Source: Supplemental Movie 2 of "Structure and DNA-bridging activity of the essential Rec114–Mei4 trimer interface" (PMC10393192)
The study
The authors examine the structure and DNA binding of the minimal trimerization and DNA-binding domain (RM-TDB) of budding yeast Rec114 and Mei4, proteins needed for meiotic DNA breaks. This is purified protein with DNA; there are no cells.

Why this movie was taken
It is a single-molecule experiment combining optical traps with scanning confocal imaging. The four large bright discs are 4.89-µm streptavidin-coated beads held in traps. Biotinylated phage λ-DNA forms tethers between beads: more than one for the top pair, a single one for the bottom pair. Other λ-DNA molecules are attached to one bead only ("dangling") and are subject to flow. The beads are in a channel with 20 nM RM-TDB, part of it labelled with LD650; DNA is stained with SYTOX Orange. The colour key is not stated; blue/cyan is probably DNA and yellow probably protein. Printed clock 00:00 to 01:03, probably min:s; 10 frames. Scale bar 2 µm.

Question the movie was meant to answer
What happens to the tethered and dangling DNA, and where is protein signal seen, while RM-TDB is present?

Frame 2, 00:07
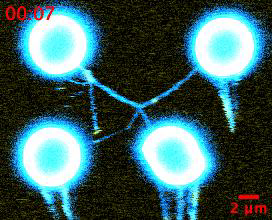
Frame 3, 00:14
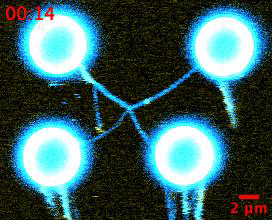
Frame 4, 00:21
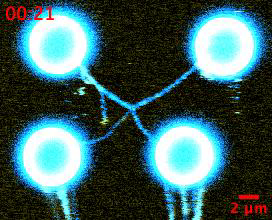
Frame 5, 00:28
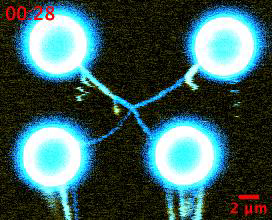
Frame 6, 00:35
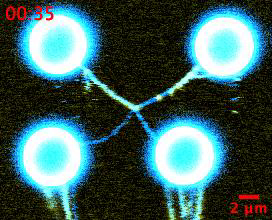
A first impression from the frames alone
The protein coat continues along the multi-DNA tether but does not enter the single DNA joined to it. Frames: after the near-arm coat reaches the junction (00:35), coat appears on the far arm just beyond it (00:42), while both single-tether arms in the same solution remain at background to 01:03. Inference: stable loading needs a second duplex, so the bridge rather than the binding site may be the retained unit. Alternatives are lower tension on the multi-DNA arms, more DNA per µm, or a coat unable to cross a junction between different molecules.

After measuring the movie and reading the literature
Meiotic protein coats bundled DNA, not single strands
In one movie, a yeast meiosis protein coats the DNA tether that loose strands zip onto, advancing mostly inward from both beads, while the DNA crossing that tether stays bare, as the authors themselves report.

Tests that could not be run come first: forces on each arm, raw photon counts, matched one-versus-two-DNA tethers and mutants. The mechanism is therefore inferred, from one movie with one junction.

Four beads hold two crossed DNA tethers. Both arms of the top tether become covered with the Rec114-Mei4 minimal domain; both arms of the bottom tether do not. From 00:35 protein signal is 101-150 display units above background on the top arms and 11-21 on the bottom arms, the level of the top arms before coating. From 00:42 the integrated difference is about tenfold.

The route differs from the description. At the left, the coat front sits where a dangling DNA joins the tether: the branch point moves from 11 to 38 px as the free tail shortens from 50 to 11 px. At the right, coat enters from the right bead at 00:28 and covers about 50 of 69 px by 00:42, when only 13 px beyond the junction are coated. So most of the far arm is not coated by continuation through the junction, although a short patch does lie past it.

The best reading is that protein is retained where DNA is being aligned. Slack alone is not enough: the middle of the loose tail stays at bare-arm level. Nor did bead movement release the right arm: the top beads stay within 1 px while it is coated. Movie 1 shows coat arriving as strands merge, and the single tether of Movie 4 remains uncoated apart from one late focus.

Several measurements are awkward. The lower right arm stains twice as brightly as the lower left and as brightly as the bare top right, so stain cannot certify which arms are single; force-dependent dye binding may explain it. The top right arm stayed bare until zipped, despite being described as several DNAs. If the loose tail is a two-armed loop, its bare middle shows that two nearby duplexes are not always coated. The branch-plus-tail length falls by 18%.

The paper says the main point outright. Its text and Fig. 5C legend state that the bottom single tether was not coated in this movie and infer that coaligned DNA stabilises binding; Fig. S11A repeats the geometry. Zipper-like bridging is known for Isw1a, and proximity-dependent bridging for cohesin. The finding is sound in outline, wrong about the main direction of coating, and already published.

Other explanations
1) Lower tension on the top arms is the main cause (about 8%). For: high force strips bridges (Fig. 5F, S11C; 12, 19). Against: the slack, bowed BL arm and the slack tail mid-section are bare (13, 17, 36); TR changes with beads fixed (39). Force per arm not available, so not excluded.
2) More DNA per um means more binding sites (about 3%). Against: BR and bare TR stain alike yet later differ about tenfold (17); bare top arms are no redder than bottom arms (13).
3) A coat spreading along a pre-existing multi-DNA tether that cannot cross to another molecule, i.e. the first reader's picture (about 6%). For: a patch of 1.1-1.5 um does lie past the junction, and Fig. S11A shows spreading from a crossing (19). Against: TR fills mostly from the other bead and the TL front sits at the dangling-DNA branch (17, 30).
4) Artefact of focus, saturation or colour mixing (about 3%). Against: bottom arms as narrow as bare top arms (SD 1.3-1.7 px; 17); the same tracing finds coat on the top arms in the same frames. The authors show negligible crosstalk (Fig. S12B; 37, 38), so the residual red on bare DNA is more likely display blending, ridge bias or weak binding.

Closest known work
PMC10393192 (source, opened): same movie, same contrast, same inference; nothing of substance is left as new beyond the arm-by-arm numbers and the correction of direction. PMC9882322 (its preprint, opened): same statement. PMC3281020 (Isw1a, opened), nearest independent paper: cooperative zipper-like bridging of nearby duplexes, bridging at a braided crossover, weakened by tension, and paired scDNA coated more often than linear DNA; differs in protein and in magnetic-tweezers/TEM readout. PMC6881171 (cohesin, opened): bridges need duplex proximity, tested with dual and quadruple traps; discrete and ATP/loader dependent. H-NS papers PMC4337669 and PMC5681504: seen in search only, not opened. Companion Daccache et al. 2023: not found by search (27, 31).

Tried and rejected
Counting duplexes from SYTOX: rejected, stain depends on force (25) and the LUT is a blend (17). Testing BR in frames 1-2: rejected, that bead was still being moved (right edge 173, 204, 215 px; 39) and traces miss the DNA (13). Coat continuing through the junction as the main route to TR: rejected (17). Exact conservation of dangling length: failed, the sum drops about 18% (30). Bead-centre masks hinted at shifts of 3-5 px in the top beads (36); bead edges show none above 1 px (39), so that was coat merging into the mask. Late rise of red on the Movie 4 tether (38-40; 18) vanishes once the focus columns are left out (13-15; 36).

